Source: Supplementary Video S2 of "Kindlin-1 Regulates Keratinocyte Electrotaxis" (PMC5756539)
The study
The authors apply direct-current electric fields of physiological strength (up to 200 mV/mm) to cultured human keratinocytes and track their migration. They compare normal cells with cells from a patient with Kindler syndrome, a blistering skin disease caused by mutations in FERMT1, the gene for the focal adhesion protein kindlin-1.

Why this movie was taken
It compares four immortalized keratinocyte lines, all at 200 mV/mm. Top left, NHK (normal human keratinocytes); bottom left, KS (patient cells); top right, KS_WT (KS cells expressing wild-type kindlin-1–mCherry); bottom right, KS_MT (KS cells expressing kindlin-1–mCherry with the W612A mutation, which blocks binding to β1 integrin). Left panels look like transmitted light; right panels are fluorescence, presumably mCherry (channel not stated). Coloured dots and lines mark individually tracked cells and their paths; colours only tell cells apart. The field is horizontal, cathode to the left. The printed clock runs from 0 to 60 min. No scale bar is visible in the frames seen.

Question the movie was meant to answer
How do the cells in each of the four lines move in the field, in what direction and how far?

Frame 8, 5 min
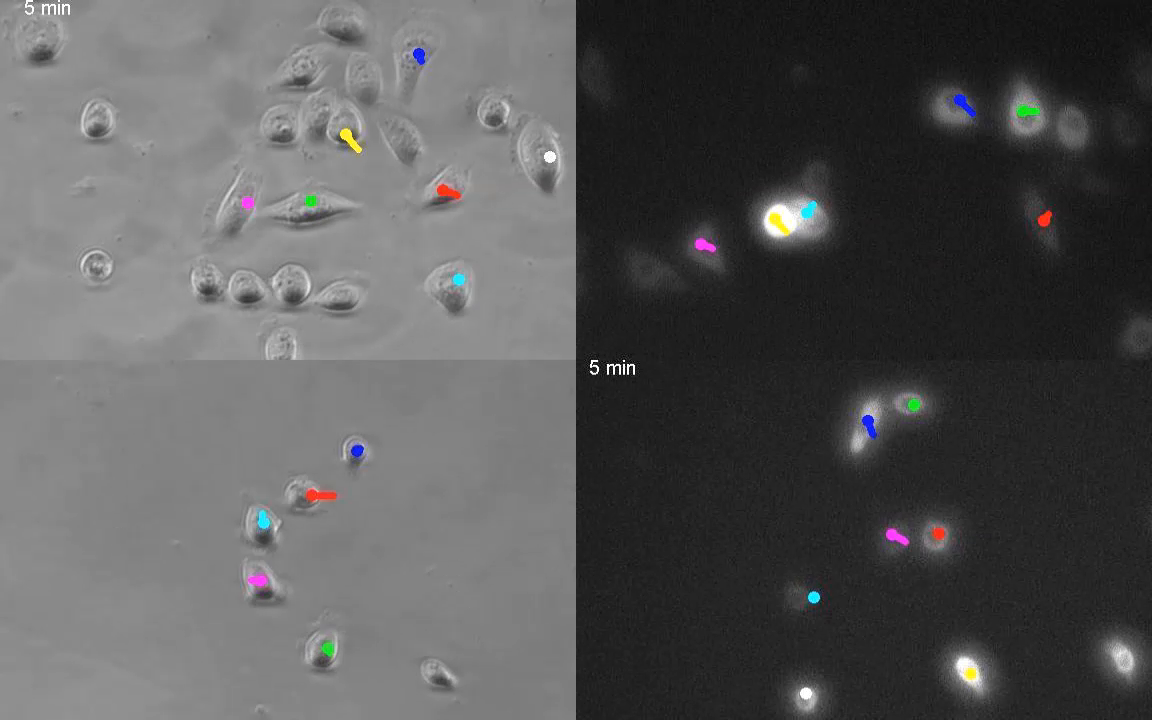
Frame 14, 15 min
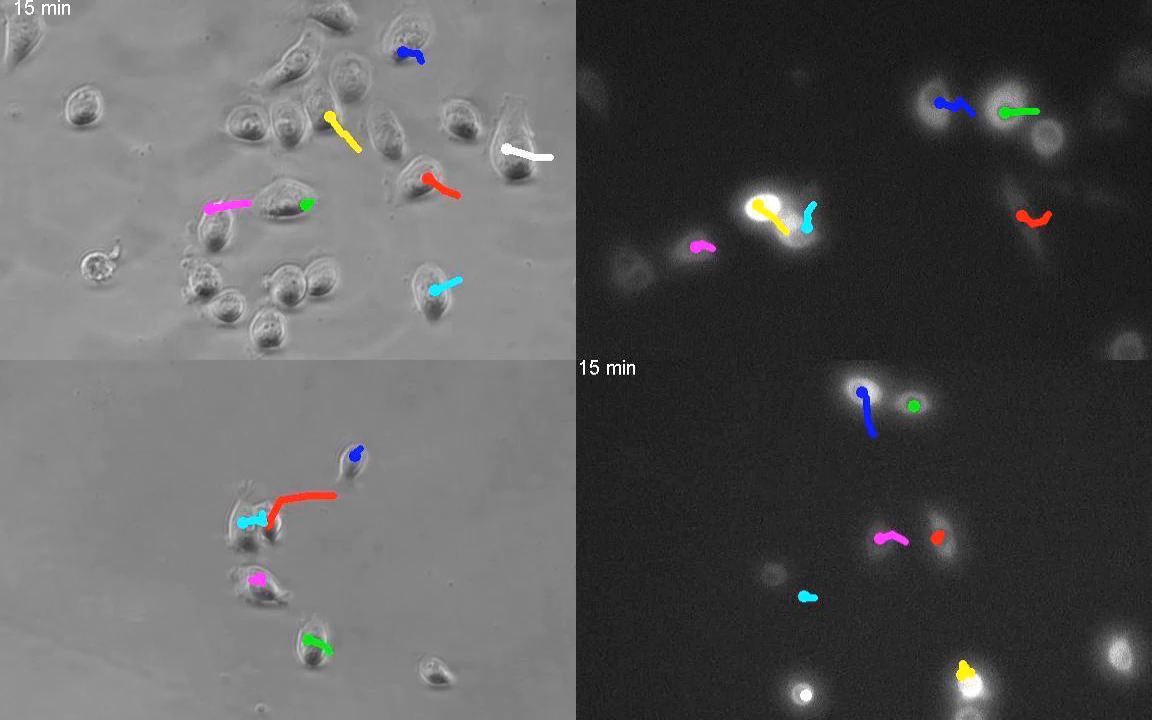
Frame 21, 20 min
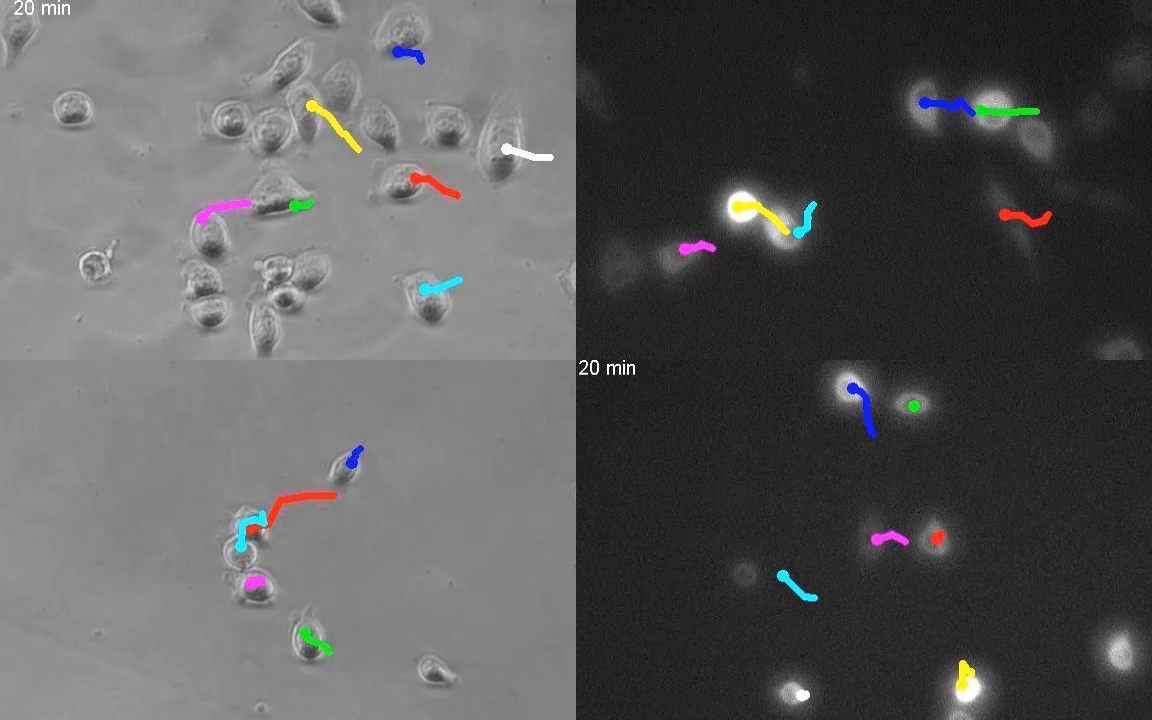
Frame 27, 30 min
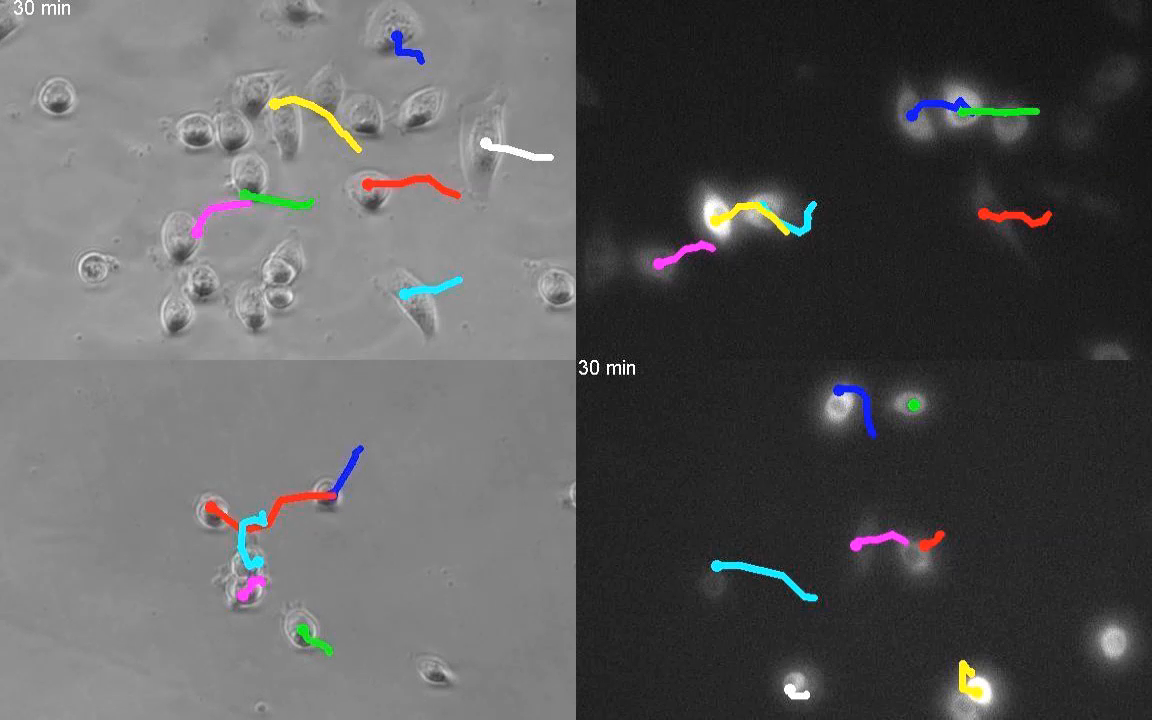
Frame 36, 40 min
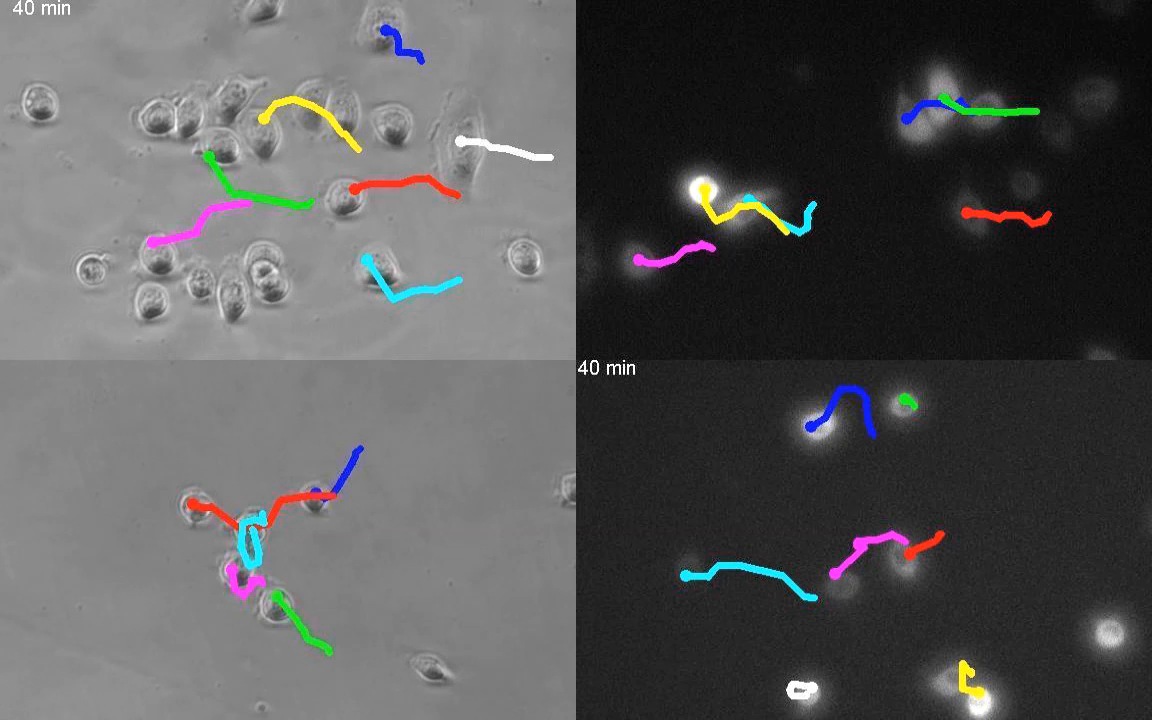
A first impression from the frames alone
Kindlin-1-deficient cells converge on each other from different sides rather than just losing direction. The five cells start spread apart. The lower cell travels obliquely up toward the group, the upper one obliquely down toward it, the runner goes out cathodally and turns back, and the two middle cells shuffle between each other. By 60 min all five lie in a compact cluster. Plain random motility would tend to spread them. Mutual attraction, retention on contact, or a shared matrix patch could compete with the field when beta1 grip is lost. That would make low cathodal directedness a change of priority among cues, not blindness to the field. It is one cluster, and one identity becomes uncertain at 55 min.

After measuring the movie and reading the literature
One patient-cell group gathers; other fields do not
In one field of view, five of the six skin cells lacking kindlin-1 that were in view at the start gathered into a tight group during an hour in an electric field, but the one other field of these patient cells at the same voltage did not gather as a group, so gathering cannot be taken as the reason they follow the field poorly.

The decisive tests, many fields with and without current and cadherin blocking, cannot be run here, and the one replicate field available came out against group gathering.

Keratinocytes normally crawl to the cathode at 200 mV/mm. Patient cells without kindlin-1 do so poorly. The first reader saw five tracked patient cells in Video S2 gather, and suggested that neighbours had outranked the field.

The gathering is real in this field, for five of the six cells in view at the start; the sixth stayed put. Over thirteen images five minutes apart the radius of gyration falls from 83 to 35 pixels and nearest-neighbour distance from 70 to 28; counting bodies instead of dots gives 40 and 35. Random rotation rarely does this (p 0.002; 0.003 with the paper's cathodal bias). Swapping displacements among cells, which keeps shared drift, gives the minimum possible p, 0.008, and with drift removed all five move inward. The red track's return is one 84-pixel jump, possibly a label swap, though no cell remains where it had been.

The interpretation is not supported. In Video S1 the other patient field at 200 mV/mm does not gather as a group (132 to 138 pixels), patient cells at 100 mV/mm spread, and the mutant panel spreads (117 to 151). Within the gathering field, steps to 50 minutes lean more to the cathode (cosine 0.38) than to the other cells (0.21), and red touched cyan and left. Normal cells in S1 also draw together while moving cathodally, so a shrinking group alone does not show attraction.

Some measurements go the other way. Nearest-neighbour distance in the second patient field fell from 84 to 68 pixels (p 0.05-0.07); patient cells without field contracted weakly (125 to 106, permutation p 0.09); and of two isolated patient cells in S1 one moved across the field but the other went cathodally. Durations differ between videos.

The source paper prints this field in Figure 2e, apparently later, still knotted, without describing the knot; its origin-centred plots discard spacing. Methods say transient contacts did not affect the response, and I saw no data for it. Residual directedness is already plotted. The nearest paper opened, PMC8307614, shows E-cadherin adhesion competing with the field in keratinocyte sheets. What remains new is one unreplicated field.

I infer local gathering of nearby, weakly directed cells, perhaps with contact retention; the cause is untested. This 'representative' panel may be more cohesive than patient cells usually are.

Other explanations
1. Contact retention or cell-cell adhesion competing with the field: about 0.22. For: permutation p 0.008; knot persists in Figure 2e; borderline nearest-neighbour approach in S1 KS 200; E-cadherin adhesion resists electrotaxis in keratinocyte sheets (PMC8307614). Against: red left cyan after contact; the cells were kept in KSFM, normally low in calcium (established knowledge; calcium during recording not stated); no junction marker. Untested.
2. Shared matrix patch: about 0.1. For: cyan and magenta shuttle over one small area. Against: nothing visible in transmitted light. Untested, no label.
3. Kindlin-1 loss generally making mutual attraction outrank the field (first reader): about 0.06. Against: 0 of 1 other KS 200 fields gathers as a group; mutant panel spreads.
4. Tracking or cropping artefact: about 0.02. Bodies themselves gather (Rg 40 px) and static debris stays in place; only the last red leg is suspect.
5. Common cathodal flow catching slower leaders: fits NHK in S1 (Rg 112 -> 75, mean cathodal cosine 0.98); in KS S2 gathering survives drift removal, so not the whole cause.

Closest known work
Nearest: PMC8307614 (opened by keyword): in mouse keratinocyte sheets E-cadherin adhesion competes with the electric cue; blocking it improves control. Same: cell-cell cue against field. Differs: sheets, normal cells, no kindlin.
PMC5756539 (source, opened): same field plotted, gathering not described, neighbour effects dismissed in one sentence.
PMC9582662 (opened by keyword): osteoblast electrotaxis, modelled neighbour interactions. Same: sparse cells, neighbours affect direction. Differs: neighbours help directedness; no gathering.
PMC3679067 (opened by keyword): KS keratinocytes with poor beta1 function; mentions defective cell-cell contacts in patient epidermis, which argues against stronger cohesion. No field.
PMC6345584 (not opened, abstract): reduced EGFR in KS cells.
Left as new: only one unreplicated field where sparse kindlin-1-deficient cells gather under current. Eight searches found no report of it.

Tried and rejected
Automatic dot finding failed where tracks overlap; positions were corrected by eye. The step-shuffled random walk (0 of 5000) was not relied on: it includes the suspect red jump at 60 min and ignores drift. The rotation null also flags the cathodal NHK field in S1, so a drift-keeping permutation was added; that still gives p 0.025 for NHK in S1, so a modest p is not specific to KS. KS_WT nearest-neighbour distance is also low against the rotation null (p 0.04-0.06) without falling (64 -> 69). Ambiguous white tracks in S1 KS 100 and the white NHK track in S1 were left out. S1 fields run longer (95-120 min where printed) than S2 (60 min), so durations are not matched. No correction for nine panels. The Figure 2e bar called 100 um seems too long for the cell size, so distances are in pixels.

